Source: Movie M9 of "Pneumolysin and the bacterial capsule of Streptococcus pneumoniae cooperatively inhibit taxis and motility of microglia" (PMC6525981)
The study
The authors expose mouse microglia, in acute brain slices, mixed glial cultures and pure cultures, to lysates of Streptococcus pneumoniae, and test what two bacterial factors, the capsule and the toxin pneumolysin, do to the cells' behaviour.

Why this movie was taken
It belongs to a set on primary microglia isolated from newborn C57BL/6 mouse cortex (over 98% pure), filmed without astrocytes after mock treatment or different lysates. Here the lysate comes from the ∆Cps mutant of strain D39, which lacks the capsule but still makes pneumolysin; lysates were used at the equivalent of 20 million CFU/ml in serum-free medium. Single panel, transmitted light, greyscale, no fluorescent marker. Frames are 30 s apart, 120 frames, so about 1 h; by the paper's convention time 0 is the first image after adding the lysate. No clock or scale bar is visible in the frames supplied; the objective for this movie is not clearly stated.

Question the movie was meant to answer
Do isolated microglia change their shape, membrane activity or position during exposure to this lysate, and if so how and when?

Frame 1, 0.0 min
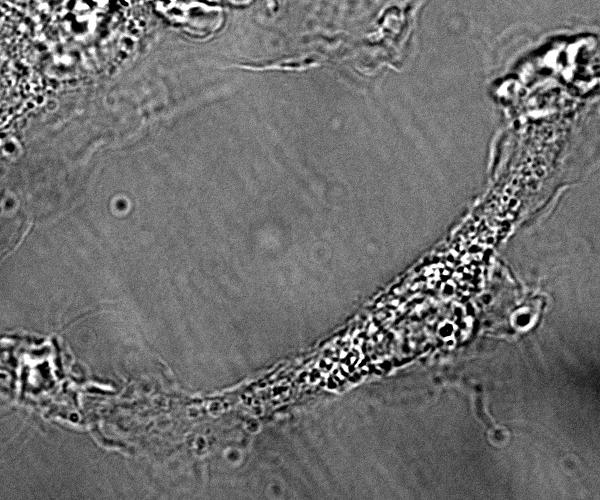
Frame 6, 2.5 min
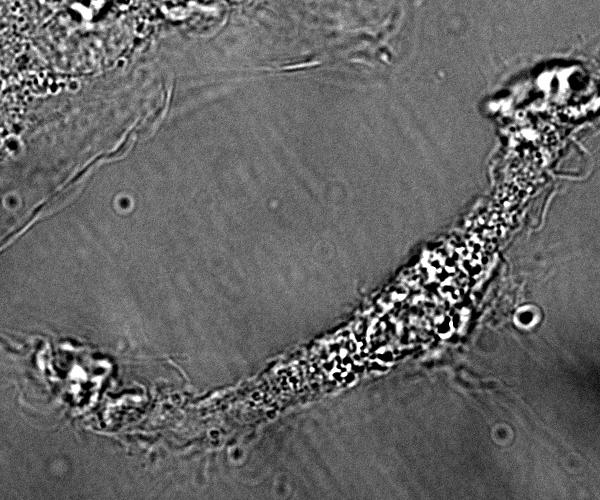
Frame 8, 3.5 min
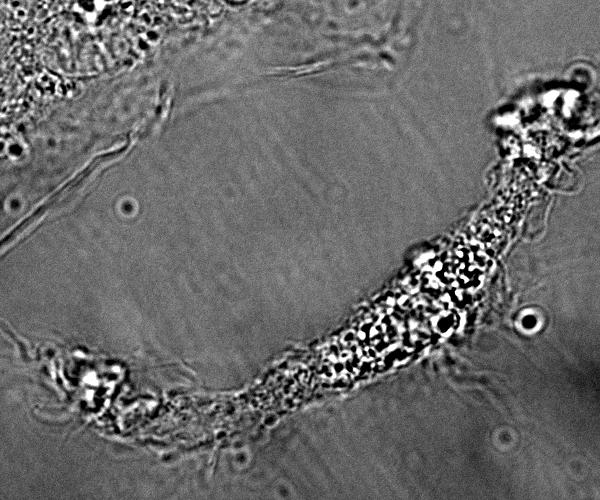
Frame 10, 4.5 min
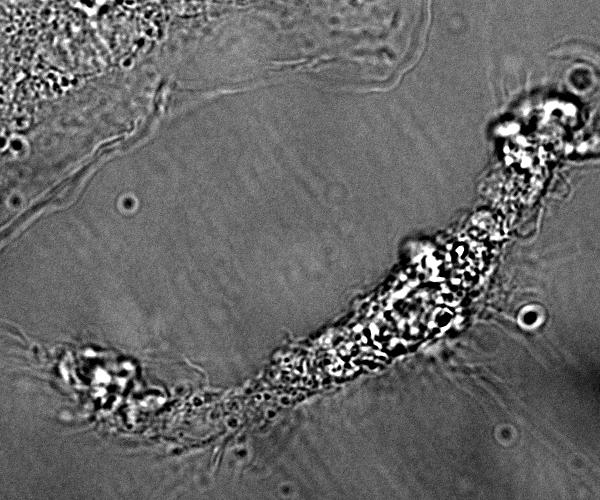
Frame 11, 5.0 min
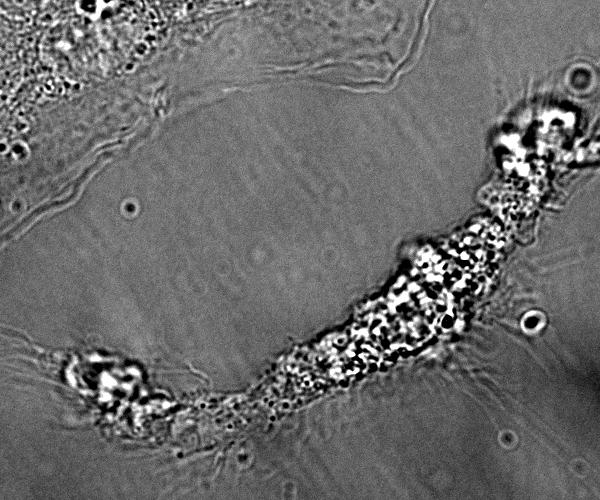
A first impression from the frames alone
Neighbouring microglia diverge: one gathers into a fibre-tethered oval while the other stays spread and creeps forward. Frames: the central cell draws in both arms until its granular body is about a third of the starting visible length, while the neighbour keeps ruffling and its lower margin and nuclear region move forward. They share medium, dish and focal field. Inference: if the lysate acts at all, its effect depends on cell state, such as adhesion strength, myosin activity, prior activation or pneumolysin binding. A spontaneous difference fits equally well, because only one cell rounds.

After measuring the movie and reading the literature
One microglial cell shrinks while its neighbour spreads
In a dish of isolated mouse microglia given a bacterial extract, one long cell pulls in both arms and becomes an oval held by thin fibres, while the one cell beside it stays flat and moves its edge slowly forward; the paper already reports the shrinking, and a difference between two cells cannot show why they differ.

The tests that would decide the interpretation cannot be run: there is no frame before addition, no marker of cell state, and only two cells in one movie for this lysate. What follows separates what is seen from what is untested.

Seen: one of two visible microglia, a long central cell, draws in both arms over an hour and ends as a dense oval held by radiating fibres. The other, a flat cell cropped at upper left, stays spread, ruffles and pushes its lower margin forward. I corrected stage jitter with fixed debris; two particles agree to within about 0.7 px. The central cell shortens from at least 657 px to about 250-270 px, and the final oval is about 0.37 of the starting chord. The neighbour's margin advances about 25-45 px on three lines, mainly after frames 40-60; before that it is flat or slightly retreating, and one line falls back late. Its granular region follows on one line, but a second measure was weak, so I do not claim that the nucleus or whole cell moved.

Untested: why the two cells differ, and whether the lysate causes the contraction. The central cell shortens fastest in the first minutes and a few fibres exist at frame 1, so contraction could have begun at or before addition.

The other movies make unequal neighbours look common, though by eye only. Under lysate lacking both pneumolysin and capsule, one of three main cells folds up within about two minutes and later respreads. Under wild-type lysate one cell draws in an arm among spread cells; the kymograph did not confirm this cleanly. With mock treatment none of two cells rounds, yet they differ in shape and one loses about a third of its textured area. Against my ordinary reading, the stable tethered oval occurs only in this ∆Cps movie, one of five.

The source paper reports the contraction: under ∆Cps lysate cells 'predominantly shrunk', and Figure 5c shows this very cell and its fibres. The spread neighbour is visible in those panels but is not marked, counted or discussed, including in the Discussion. Astrocytes retracting under sublytic pneumolysin, with only part of the population permeabilized, are already published. What remains is a single unremarked neighbour.

I judge this a correct description of probable ordinary variation around a published effect. Scoring many cells before and after addition, in mock and each lysate, would settle whether the responding fraction differs.

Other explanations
1. Lysate effect gated by cell state (adhesion, myosin, activation, toxin bound), about 12%. For: same dish and medium; the astrocyte study reports a permeabilized subpopulation that plateaus. Against: 1 of 2 cells, no state measured, and M8 diverges without pneumolysin.
2. Contraction already under way, or caused by handling or medium change at addition, independent of lysate, about 17%. For: no delay, and a few fibres at frame 1; M8 also folds in its very first frames. Against: 0 of 2 mock cells round; the mock cell's length goes from 742 to 699 px, although its textured area falls by about a third (81,424 to 54,232 px), so mock cells are not static.
3. The neighbour advances because the central cell vacates space or signals to it, about 3%. For: its advance begins around frames 40-60, after most of the shortening. Against: no contact is seen across the gap, and the flat mock cell also spreads.
4. Drift, focus or cropping, below 2%: excluded for the contraction and the margin by debris registration; cropping does limit the neighbour.
5. Cell death, about 2%: processes stay active to the end; PI-negative cells are reported for mixed cultures, but there is no viability dye here.

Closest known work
Nearest: PMC6525981 (source; opened). Same cell, shrinkage and fibres reported; what is left is only that its one visible neighbour did not shrink and advanced its margin.
PMC3210454 (opened at passages): live astrocytes under sublytic pneumolysin retract individually within 30 min by actin, and a permeabilized subpopulation plateaus while non-permeabilized cells change shape. Same toxin, similar retraction and unequal cell fates; differs in cell type, purified toxin and no adjacent-pair comparison.
PMC9418233 (opened at passages): pneumococcal lysates and pneumolysin raise endocytosis in microglia and astrocytes; no retraction or neighbour comparison in the passages read.
Search results only, not opened: PMC10534015 (heterogeneous microglial responses in trypanosome infection), PMC3978165 (suilysin, RhoA/Rac1), PMC7551085 (macrophages and cytolysins).

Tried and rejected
A check: texture mask too loose, merged fibres with the body; replaced. A check: stricter mask lost the left arm in early frames; used only for kymographs. A check returned nothing and was rerun lighter as a check. In a check the core measure jumps between frames (for example 219 then 416 px) when arms merge with the body, so only its late value is used. A check: segmentation of comparison movies selected almost the whole box; discarded. A check: the M8 mask fluctuated with ruffles and did not capture the fold seen by eye, so M8 is by eye only; the mock cell mask was usable; the D39 kymograph crosses another cell and did not show a clear arm retraction, so M11 is by eye only. Seven searches returned no report of adjacent microglia diverging under pneumococcal lysate; that is weak evidence of absence. A 'fibres surround the cell at frame 1' wording was narrowed to 'a few' after a check.

